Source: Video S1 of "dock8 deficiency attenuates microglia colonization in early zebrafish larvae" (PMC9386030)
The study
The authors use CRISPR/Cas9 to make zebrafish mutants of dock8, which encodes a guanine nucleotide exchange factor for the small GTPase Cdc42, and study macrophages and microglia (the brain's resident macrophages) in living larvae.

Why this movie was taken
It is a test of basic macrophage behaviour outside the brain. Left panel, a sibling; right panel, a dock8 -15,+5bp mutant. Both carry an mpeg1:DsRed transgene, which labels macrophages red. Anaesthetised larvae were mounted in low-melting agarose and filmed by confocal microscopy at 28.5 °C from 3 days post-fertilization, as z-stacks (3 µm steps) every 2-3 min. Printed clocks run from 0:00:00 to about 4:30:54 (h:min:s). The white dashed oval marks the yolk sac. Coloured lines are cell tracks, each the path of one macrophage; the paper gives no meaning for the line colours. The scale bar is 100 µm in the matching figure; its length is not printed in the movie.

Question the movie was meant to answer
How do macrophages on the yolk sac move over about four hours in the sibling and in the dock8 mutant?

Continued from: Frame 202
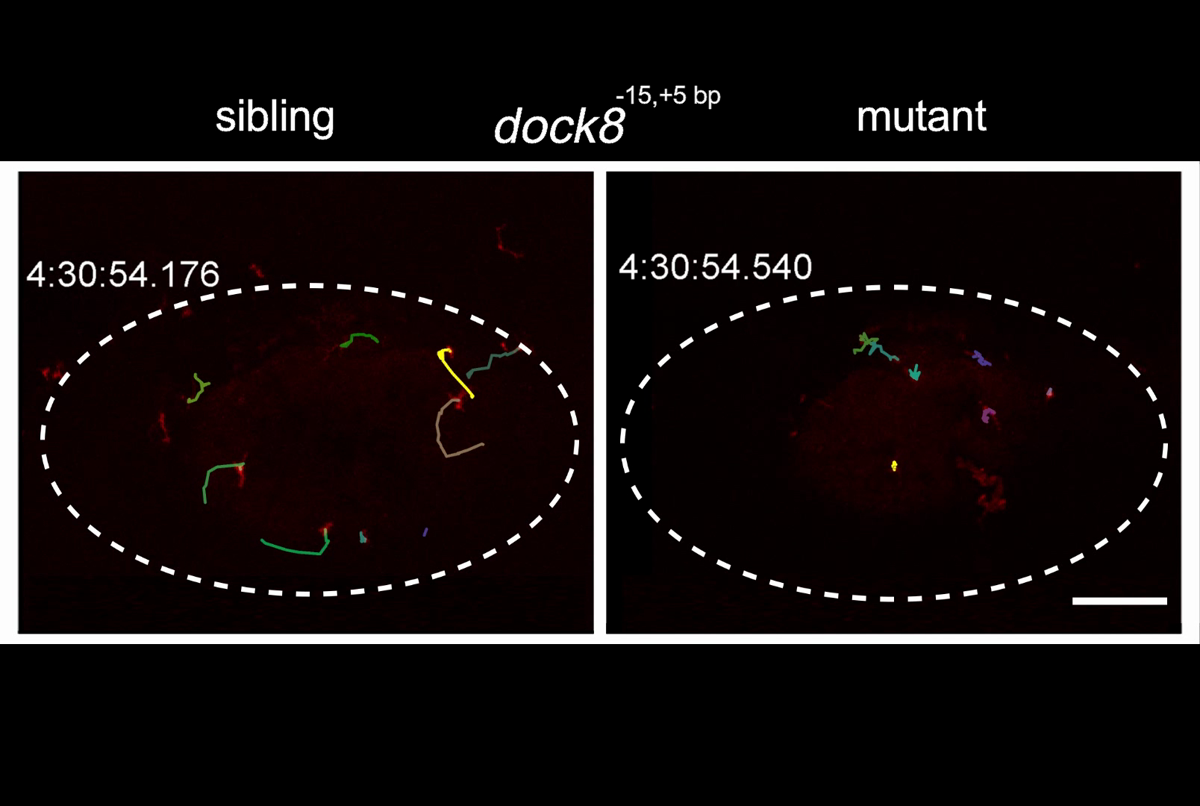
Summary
Macrophages on the larval yolk sac patrol by alternating rest and short runs. A process reaches out, probably anchors as actin assembles behind it, and the body follows; otherwise the process is withdrawn and another takes over. DsRed fills the cells but does not show actin, Cdc42 or adhesion, so that mechanism is inferred. Both larvae carry macrophages on the yolk at 0:00, and cells of both genotypes are crawling by 0:13 and turning by 0:16. Sibling cells make many of the longer runs: about 45 µm by 0:32 and 0:48 (if the bar is 100 µm), and about 50 µm across a self-made loop by 2:09. Mutant cells also run, restart and reverse: about 35 µm by 0:13, a U-turn by 0:48, a step out and back by 1:37, and about 55 µm in ten minutes from 2:54, on a par with the longer tracked sibling runs. From 3:30 to 4:31 mutant cells mostly make short hooks, apart from one move of about 20 µm by 4:11, while several sibling cells keep travelling.

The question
The movie answers partly. Macrophages in both larvae crawl over the yolk in bursts, pause and re-steer, so basic motility does not require Dock8; the mutant tracks at 0:13, 0:48 and 3:04 show this. Sibling cells more often make longer runs: steps of 15 µm or more within 3 minutes are roughly four times as frequent, in about twice as many tracked cells, and the mutant's final tracks are compact. That hints at lower displacement or persistence but does not establish it: one larva per genotype, few active cells, and sibling cells that also stall and loop. Trails drop their oldest segments, and some cells are untracked or leave view, so no single frame gives four-hour displacement. Elsewhere, T cells lacking DOCK8 move nearly normally in two dimensions but fail in confined tissue, whereas mouse macrophages lacking it are reported to migrate less [PMC13314484]. Full tracks from many larvae are needed.

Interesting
1. Macrophages of both genotypes extend processes that sometimes predict the next run (sibling 2:31 and 3:10; mutant 2:54 and 4:05), and sibling ones sometimes fail (2:09, 4:30). Fronts may compete, with adhesion deciding the winner. I am moderately confident. An actin reporter with a Cdc42 activity sensor, imaged every 10-20 seconds in both genotypes, would test whether Dock8 makes winners more frequent or more stable.

2. The central mutant cell stays compact and almost parked for the whole movie, shifting only several micrometres after 3:10, while its neighbours move. It could be resting, digesting, dying or not a macrophage. The stillness is clear, its cause unknown. A death marker, a lysosome dye and a second macrophage reporter would separate these.

3. The extended patch on the mutant yolk keeps its place to within a few micrometres and much of its irregular outline from 0:00 to 4:30. It could be clustered macrophages, another mpeg1-positive cell type, or autofluorescent pigment or debris. I am fairly sure it does not migrate, but unsure what it is. Membrane labelling, spectral imaging and transgene-negative larvae would tell, and more larvae would show whether it relates to Dock8.

